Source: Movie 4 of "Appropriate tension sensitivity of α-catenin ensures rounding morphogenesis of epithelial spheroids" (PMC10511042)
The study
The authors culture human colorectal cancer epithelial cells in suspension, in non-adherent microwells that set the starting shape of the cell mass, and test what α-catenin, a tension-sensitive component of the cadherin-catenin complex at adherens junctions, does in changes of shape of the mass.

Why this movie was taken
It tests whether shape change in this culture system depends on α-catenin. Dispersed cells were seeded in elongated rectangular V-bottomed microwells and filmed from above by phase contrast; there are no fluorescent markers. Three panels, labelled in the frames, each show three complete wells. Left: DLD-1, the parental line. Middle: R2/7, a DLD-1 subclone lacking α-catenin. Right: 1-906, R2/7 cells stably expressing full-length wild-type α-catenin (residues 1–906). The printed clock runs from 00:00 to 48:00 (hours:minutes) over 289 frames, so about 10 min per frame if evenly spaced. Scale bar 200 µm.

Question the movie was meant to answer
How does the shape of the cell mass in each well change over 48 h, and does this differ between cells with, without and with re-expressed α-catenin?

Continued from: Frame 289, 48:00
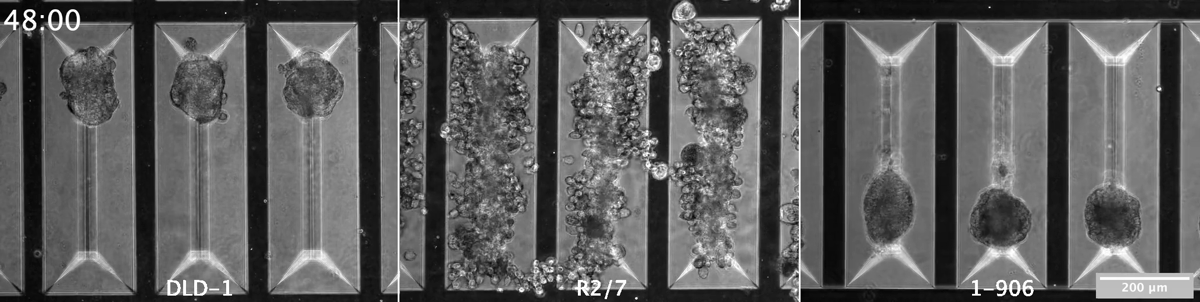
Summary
Carcinoma cells settled in troughs they cannot grip, so the shape of each mass depends largely on the forces its cells exert on one another. All nine masses began as loose strips about 500 µm long, and by 01:20 all three lines had gathered into local clumps, so this early step does not need α-catenin. The lines then separated. DLD-1 and 1-906 strips shortened mostly between 03:00 and 05:00, in jerks with folding, reached about 145–190 µm by 10:50, and rounded up until about 25:00. Afterwards they stayed compact, about 135–175 µm long at 48:00, while turning, moving along the groove, remodelling their surfaces and slowly enlarging. R2/7 cells kept exchanging neighbours and forming waists and bulges, but their strips spanned the wells throughout, spread sideways up the walls and, from about 23:00, lost round cells onto the ridges between wells. Probably α-catenin, by linking cadherin to actin, lets contacts spread and cortical tension act across the whole mass. Phase contrast shows neither tension nor the molecules.

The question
With α-catenin, the mass changes from an elongated strip to a compact, rounded body about a third of its starting length; without it, the mass stays elongated and loose. Re-expressed full-length α-catenin restores this shape change in all three wells. The movie answers the question clearly: 00:00 shows the comparable lengths, 10:50 the divergence, and 25:10 and 48:00 its persistence, which makes simple delay very unlikely. Three wells per line, wider R2/7 starting strips and rescue by one line are limits. The mechanism is answered only partly, because adhesion and contractility cannot be separated and the need for tension sensing was not tested here.

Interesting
First, compact masses travel as units: the left DLD-1 mass drifts out and returns repeatedly, once by about 170 µm within 20 minutes (42:40–43:00), and the middle one jumps about 165 µm (18:10–18:40), while the mass in a neighbouring well stays still. Weak surface traction followed by slipping is plausible; I am confident of the movement, not its cause. Imaging every minute with labelled surface cells, with and without tilting the wells, would separate crawling, rolling and sliding.

Second, clear bulges appear and deflate: two neighbouring ones on a DLD-1 mass (about 39:20–43:00), a small one on a 1-906 mass, and others on R2/7 strips, one of which shrinks within 10 minutes. They could be fluid-filled cavities, perhaps not requiring α-catenin, but swollen or dying cells are possible, especially in R2/7; confidence is moderate for the DLD-1 mass and low elsewhere. Confocal imaging with membrane, apical and death markers, plus blocking ion transport, would test this.

Third, masses with and without α-catenin both enlarge, but differently. Compact masses gain about a quarter to two-fifths in projected area between 15–20 h and 44–48 h while keeping their shape. Two R2/7 strips widen from about 90 to 150 µm by 15:40, probably too early for division alone, so loose cells spreading up the walls likely contribute; the third widens mainly after 25 h. I am confident of the areas, not the cell numbers, since depth is unseen. Nuclear counts, EdU labelling and three-dimensional volume would distinguish growth from spreading.

